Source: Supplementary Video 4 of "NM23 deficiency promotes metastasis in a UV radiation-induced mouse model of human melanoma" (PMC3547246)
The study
The authors cross mice carrying one deleted copy of the nm23-m1 and nm23-m2 genes ([m1m2]+/-) with mice overexpressing hepatocyte growth factor (HGF+), irradiate newborns with UVB/A, and compare the melanomas, and cell lines made from them, between HGF+ and HGF+ × [m1m2]+/- animals.

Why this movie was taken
It is one of six movies of scratch assays on lines from back skin melanomas: three HGF+ (A-T1, A-T2, A-T3) and three HGF+ × [m1m2]+/- (B-T2, B-T5, B-T6). By file order this is probably B-T2, but neither caption nor frames name the line. Confluent cells were kept 24 h without FBS, scratched with a 200 µl pipette tip, washed and filmed for 24 h, one image every 30 min. Single greyscale transmitted-light panel, no fluorescent marker; no printed clock or scale bar.

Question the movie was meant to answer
How do cells of this line behave at and around a scratch wound over 24 h, and how far is the gap covered?

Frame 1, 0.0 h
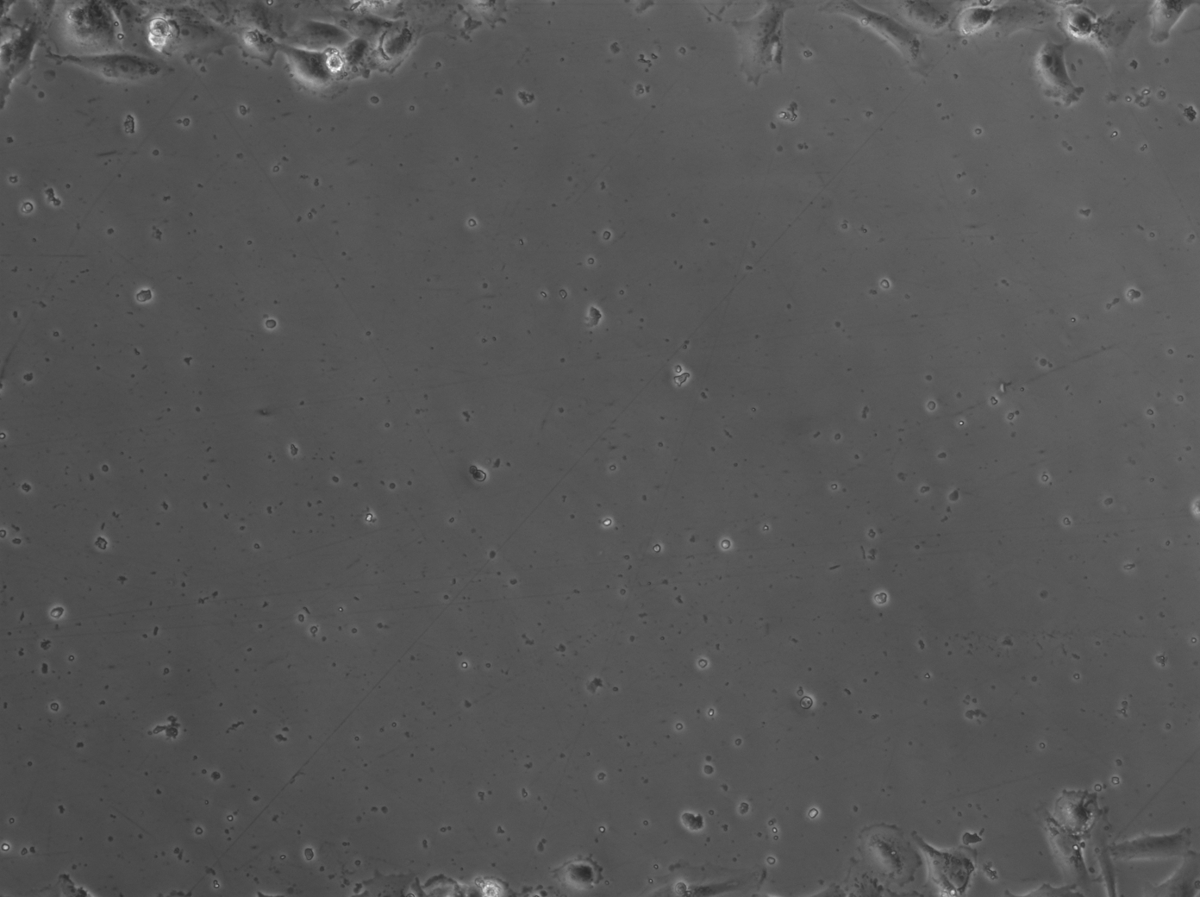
The system is a sheet of mouse melanoma cells that has just lost a strip of its population to a pipette tip. In other cultures, cells at such an edge gain free space and lose neighbours on one side. Actin polymerisation under Rac and Arp2/3 pushes a lamellipodium into the opening, integrins grip the substrate, and myosin contraction brings up the rear. HGF acting through the Met receptor promotes this spreading and scattering, and this line should carry the HGF transgene. NM23 is known as a suppressor of metastasis and motility, so the study asks whether losing one copy of m1 and m2 changes how such cells move; this film alone, from a line not named with certainty, cannot settle that. The 24 h without serum before scratching should have slowed division, so early closure would mostly reflect migration.

At the start the wound is fully open, with only scattered fragments, probably remains of torn cells, on the bare substrate. The surviving cells line its two opposite margins as a ragged, discontinuous front. Many are spread or spindle-shaped, so they are still attached, while a few are rounded and refractile, either damaged, loosened or possibly in mitosis. No cell has yet clearly advanced into the gap.

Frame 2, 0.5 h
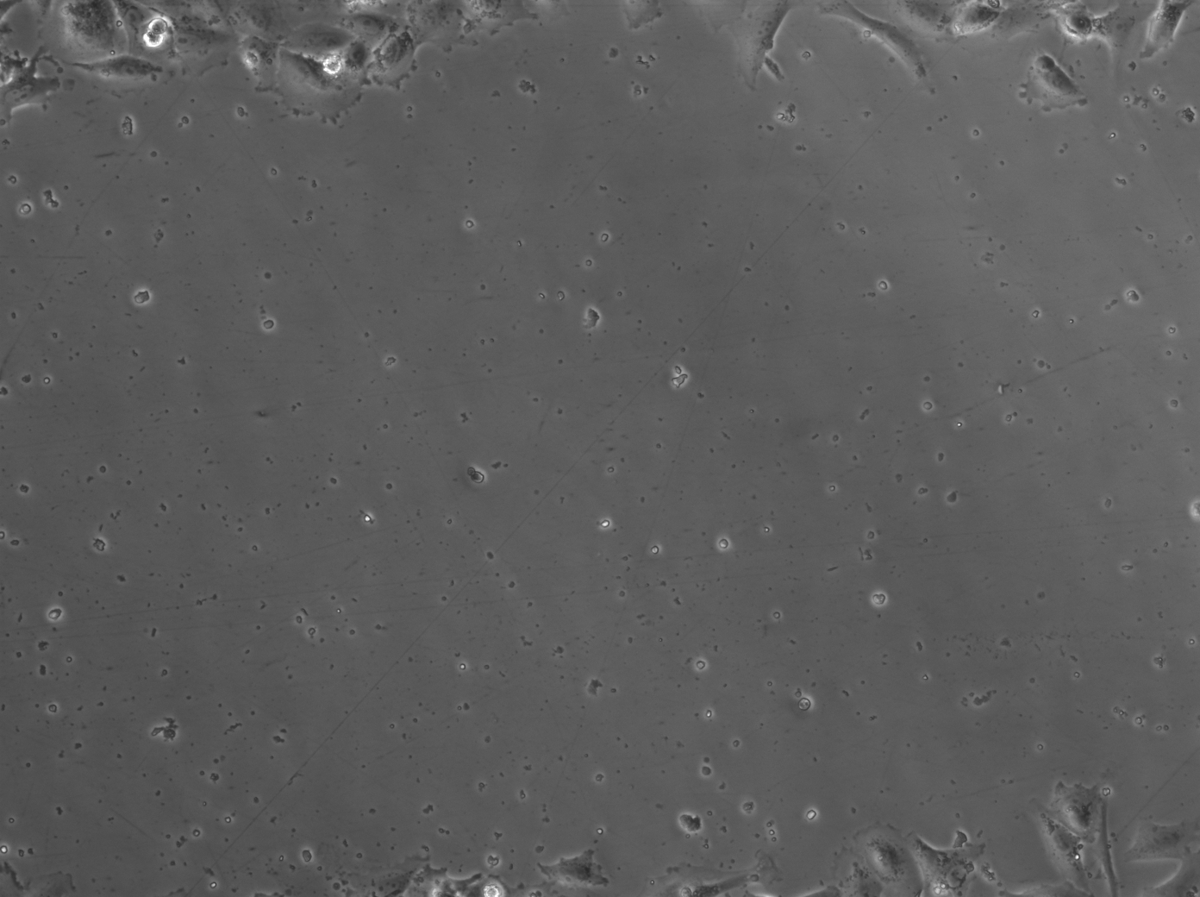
The cells at the margin have started to respread and put out protrusions, but they have not yet migrated. Within the first half hour, a cell in the dense cluster on one margin pushes a broad, thin lamella with a scalloped rim into the free space, while its cell body stays almost in place. The isolated cell near the other end of that margin also widens and gains a ruffled fringe. This is fast enough to come from actin and adhesion proteins the cells already hold, probably Rac- and Arp2/3-driven assembly, without needing new gene expression or division.

On the opposite margin, a cell that was compact and rounded has flattened into an angular shape, so it was probably loosened by the scratch and is now re-forming adhesions. That argues against lethal damage in this cell. Other refractile cells remain rounded. The response varies from cell to cell, and no cell has entered the interior of the wound, where only fragments lie.

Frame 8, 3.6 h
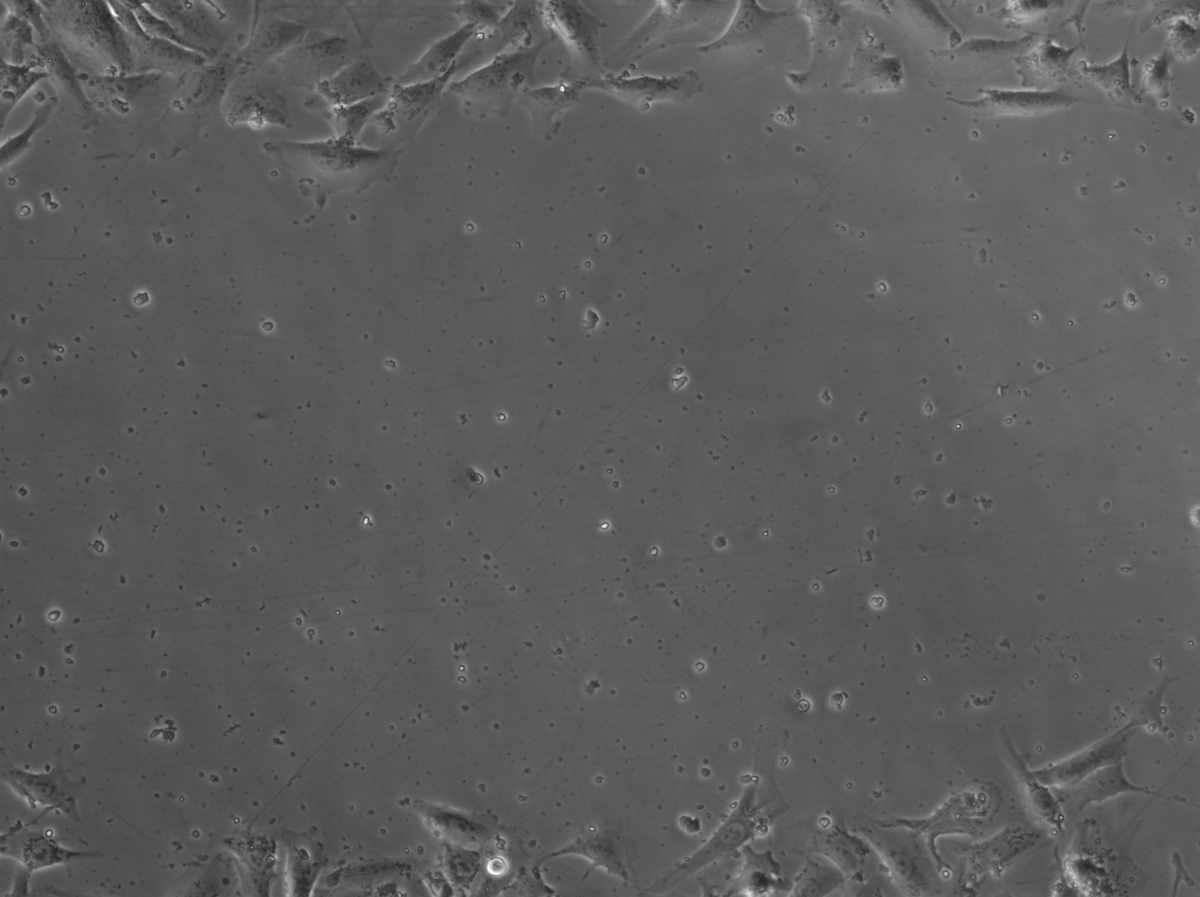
The margin cells have gone from respreading to migrating, and they do so as loosely linked individuals rather than as a sheet. In the dense cluster, the cell with the scalloped lamella keeps extending it, and by about 2.5 h its dark cell body has followed. It is now a broad fan facing the gap, joined by thin strands to cells behind. That sequence suggests actin-driven protrusion and new adhesions first, then myosin-driven advance of the body.

Spindle and branched cells arrive from behind and fill the sparse stretch of that margin, and cells on the opposite side also emerge, some with long processes reaching into the wound. Direction is not uniform: the isolated cell that had ruffled has narrowed into a spindle lying along the edge, so free space alone does not fix its polarity. At least one cell already divides: near the isolated cell, a spread cell becomes a smooth sphere by 2.0 h and a touching pair by 2.6 h, and spread cells lie there by 3.6 h. Other refractile cells are no longer evident, probably because they flattened. The wound interior remains empty of cells.

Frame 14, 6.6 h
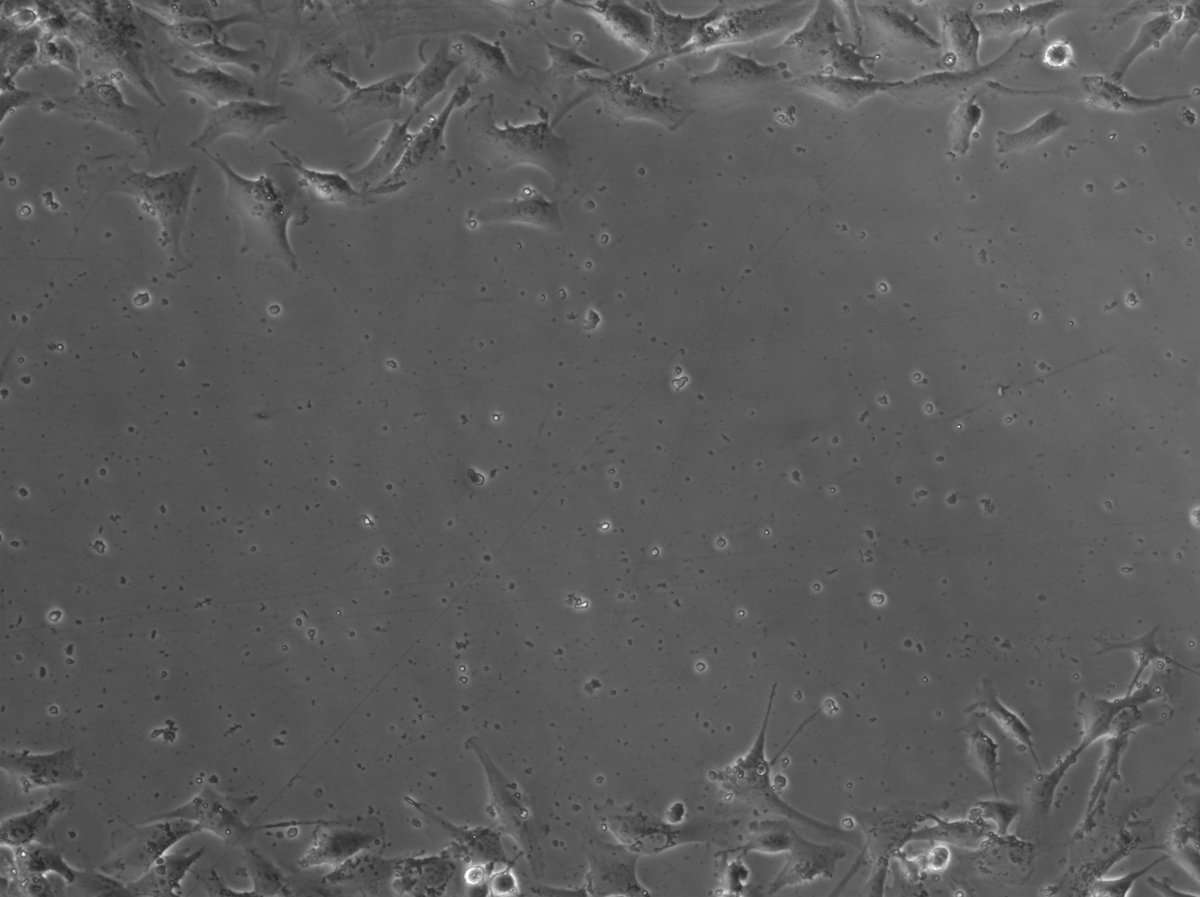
Division now visibly adds cells at both wound edges, alongside migration. At the sparse end of one margin, a cell rounds up at about 5.1 h, is a touching pair by 5.6 h, and has become two small, separate, flattened cells by 6.6 h. Across the wound, another edge cell rounds by 4.6 h, splits by 5.1 h and yields two side-by-side spindles. Serum withdrawal has therefore not stopped cycling, so closure cannot be read as migration alone. HGF–Met signalling probably helps sustain it, though leftover serum or other oncogenic drive could too.

The fan-shaped cell loses its links to followers between about 4.6 and 5.1 h, then advances alone, repeatedly reshaping while keeping a lamella toward the gap. Neighbours follow separately, which fits weak cell–cell adhesion and scattering-like movement. Across the wound, a branched cell reaches out thin processes that catch loose fragments, and as each process shortens the fragment is drawn in to the cell body, so these cells can gather remains from the substrate. Advance remains uneven, and most of the wound is still open.

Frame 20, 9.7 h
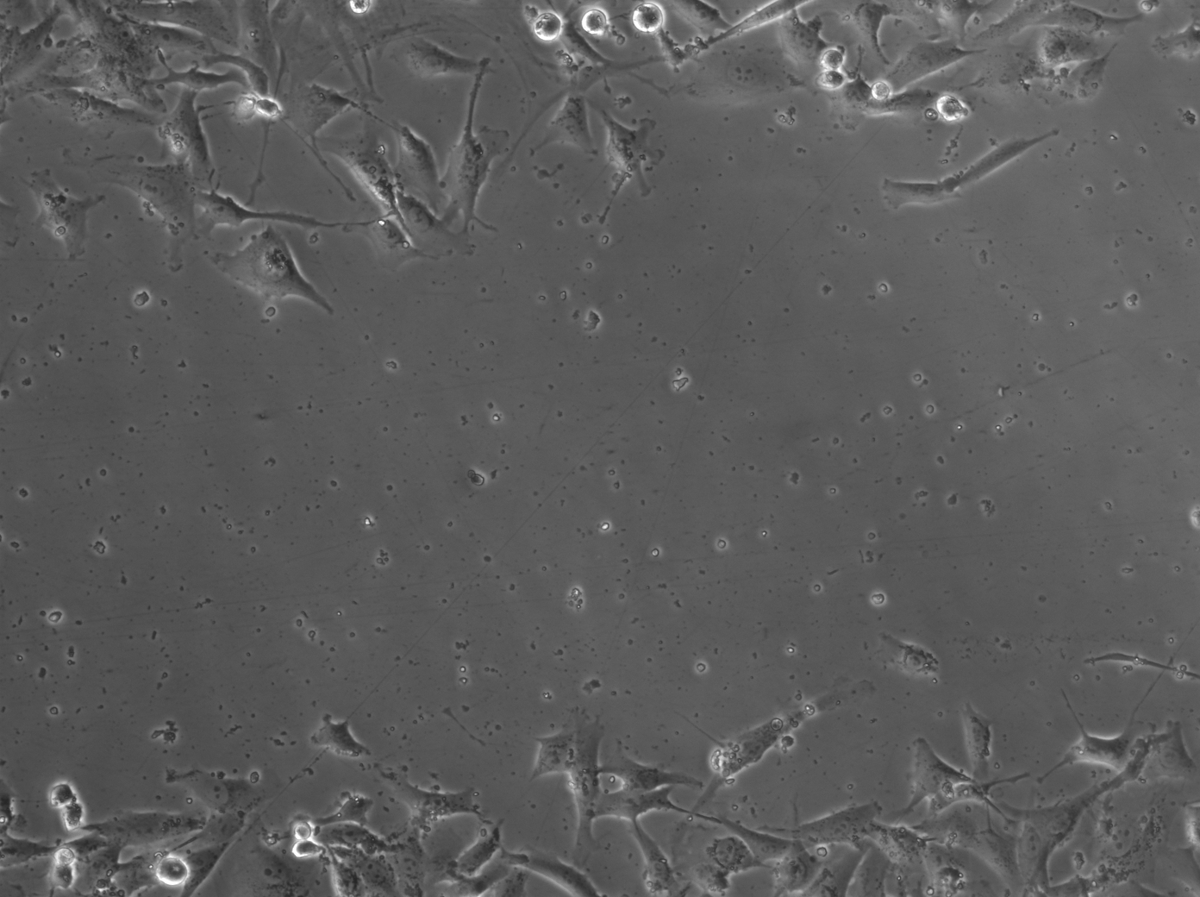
A burst of cell division now runs along both margins, so the wound is being supplied with new cells while few advance far. Round, refractile cells are scarce from 6.6 to 8.7 h, never more than about two at a time, then six to eight are present at once at 9.2–9.7 h. On one margin, at least three cells that are single and round at 9.2 h are touching pairs by 9.7 h, and a cell across the wound does the same. Other rounded cells have not yet split, so their fate is open. The clustering in time suggests partial synchrony, perhaps from serum withdrawal and washing; mitotic rounding also briefly halts migration.

Daughters of the earlier divisions behave differently. The two side-by-side spindles separate, and one crawls alone ahead of its margin, whereas the pair across the wound comes together end to end and advances only slightly. The polygonal leader in the dense cluster moves forward modestly, while a follower extends a long process sideways to touch neighbours. Contacts thus form and break, probably through weak adhesion, and the wound's centre stays empty.

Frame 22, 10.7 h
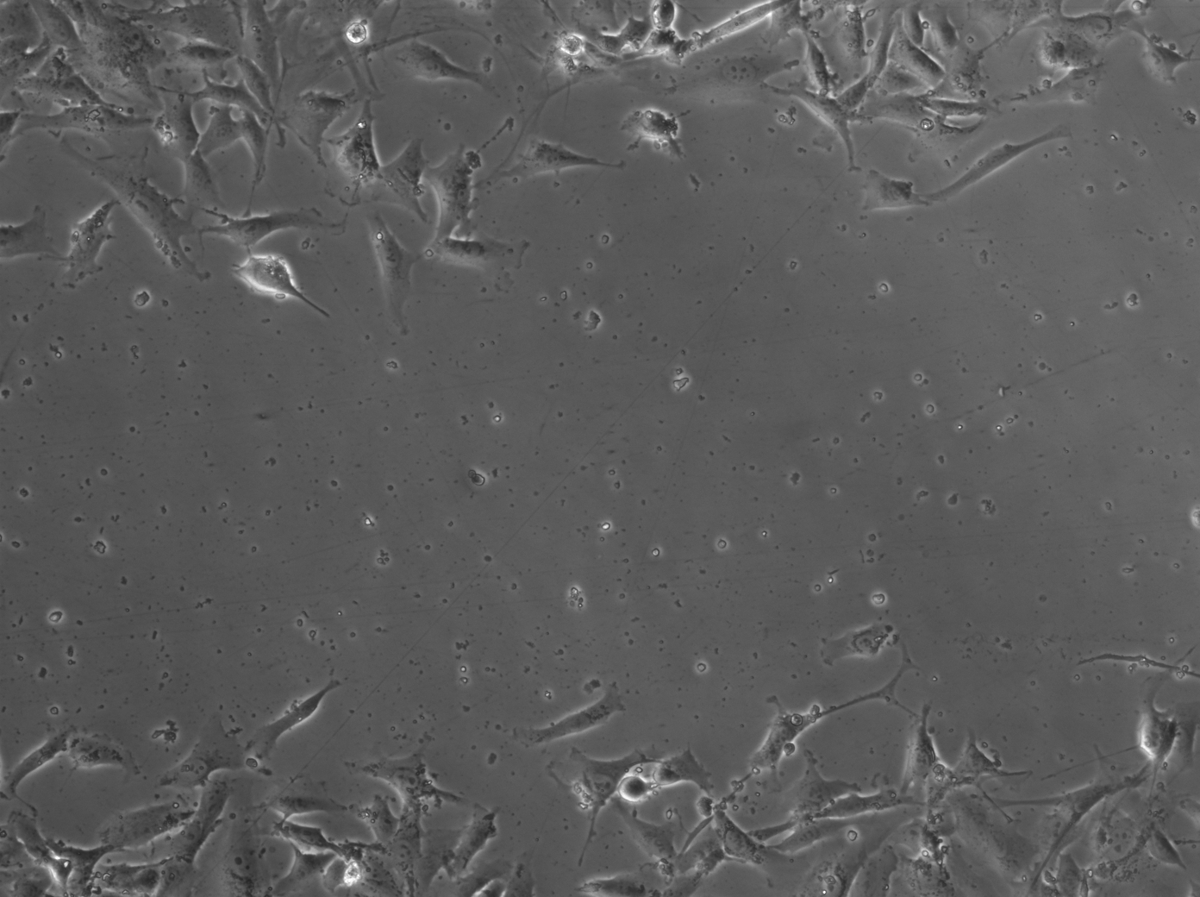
The division burst is now turning into new motile cells, because daughters re-adhere within about half an hour to an hour of splitting. Across the wound from the dense cluster, the touching pair of 9.7 h is already flattened at 10.2 h, and by 10.7 h one daughter is an elongated spindle beside its broader sister. Paired and rounded cells on the cluster's margin likewise give way to spread and spindle cells, presumably as mitotic cortical tension falls and integrin adhesions re-form.

Rounding continues elsewhere. The polygonal leader withdraws its lamella between 10.2 and 10.7 h and becomes a compact, refractile body with one thin process, so its advance stops. This is probably mitotic entry, though simple contraction is possible. Meanwhile, a neighbour slips out of the cluster and points a tapered lamella into the gap, while another lies along the edge. Across the wound, a cell extends a long, forked process toward the isolated cell ahead. Leadership thus changes hands, but the wound's centre remains empty.

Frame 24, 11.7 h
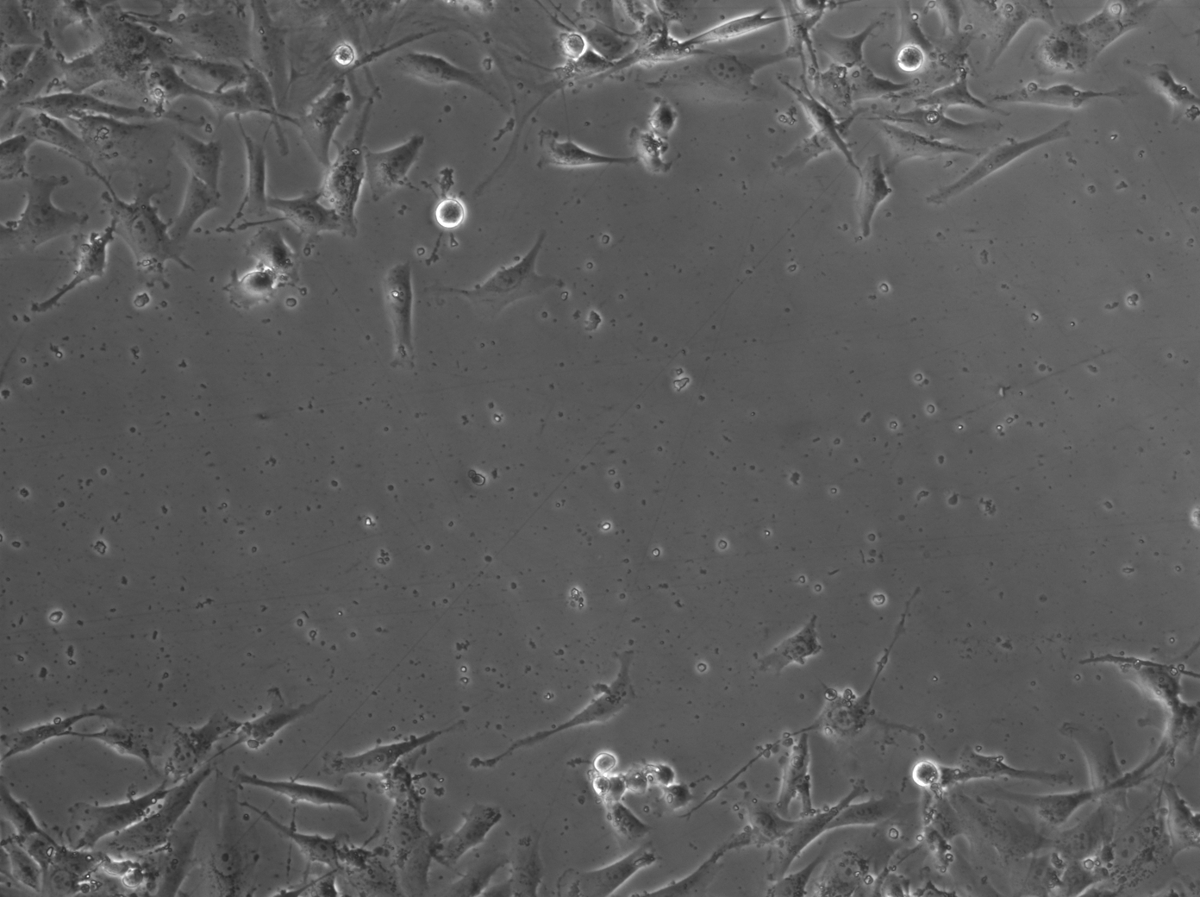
The former leader's retreat was mitotic entry: it is a smooth sphere at 11.2 h and, by 11.7 h, two touching daughters already beginning to spread. A refractile cell farther along the same margin also rounds and becomes a pair, while a spread cluster cell collapses into a sphere by 11.7 h, leaving remnants that are probably still-attached retraction fibres. Fresh round cells on both margins show that the division wave persists.

Interphase cells take over the advance. The cell that lay along the cluster's edge breaks free and heads into the gap, trailing a thin process. Across the wound, a spindle pulls forward on a long tail, so its rear adhesions probably release slowly. The isolated cell shifts sideways as the forked-process cell nears, perhaps through contact repulsion.

Nearby, a rounded cell is joined at 11.2 h by a touching pair of smaller spheres, and at 11.7 h by a short row of about five or six. Their size, only slightly below that of the first sphere, suggests neighbouring cells dividing side by side, although apoptotic blebbing is not excluded. The wound centre remains empty.

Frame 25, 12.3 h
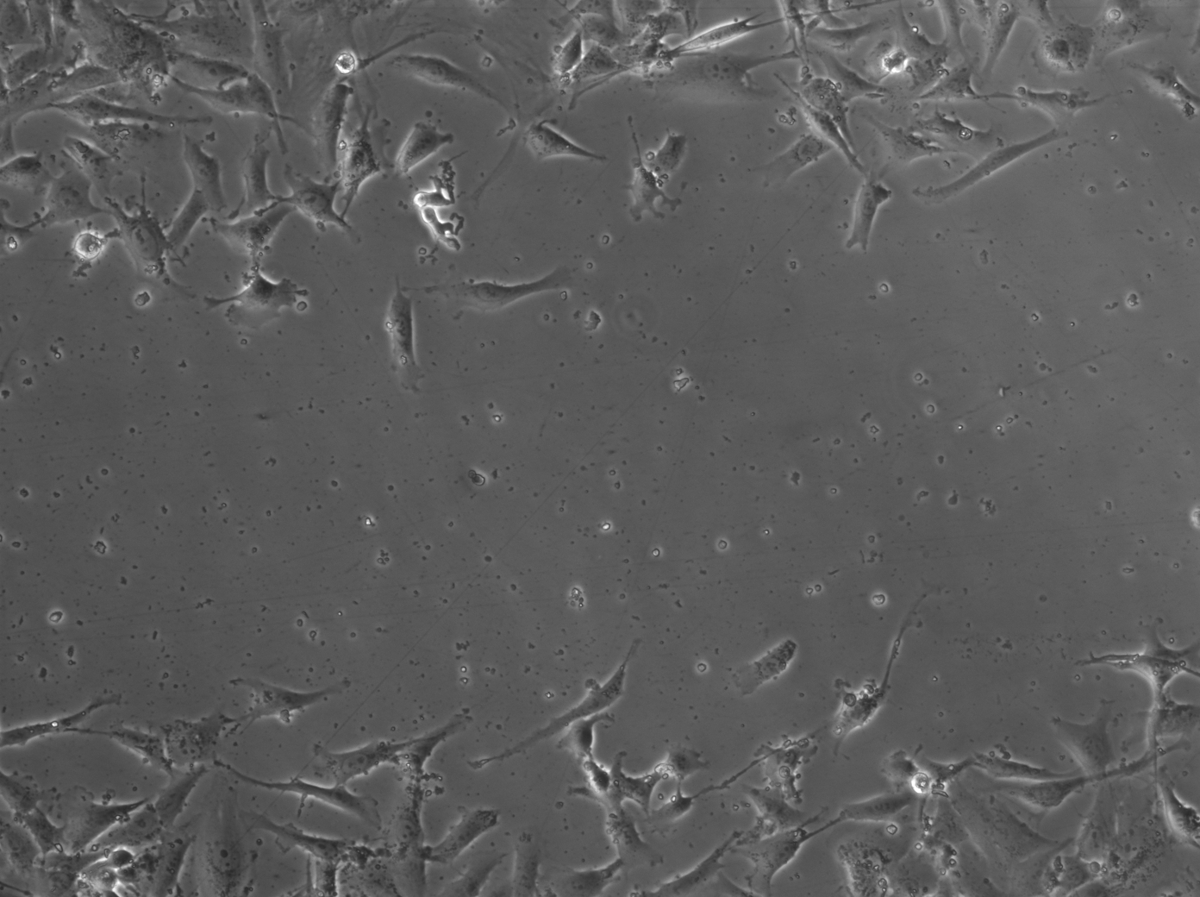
Daughter cells are rapidly rebuilding adhesions, so the division wave is again feeding motile cells to both margins. The former leader's daughters flatten and move apart, still joined by a thin strand that is either a midbody bridge or a retraction fibre. The one nearer the gap spreads a broad lamella into it, so the lineage regains its leading position within about an hour of splitting. A refractile pair farther along this margin also flattens.

The row of small spheres across the wound gives way to several spread, branched cells, which fits neighbouring divisions rather than apoptosis. The cluster's sphere becomes a lobed, irregular body along the remnants it left, probably dividing and respreading along retraction fibres, which in cultured cells guide daughters back over their mother's footprint [PMC7614879], though death is possible. Another edge cell newly rounds.

Ahead of the cluster, one loner pushes its front slightly inward, while another narrows parallel to the wound. Net advance is small and the centre stays empty.

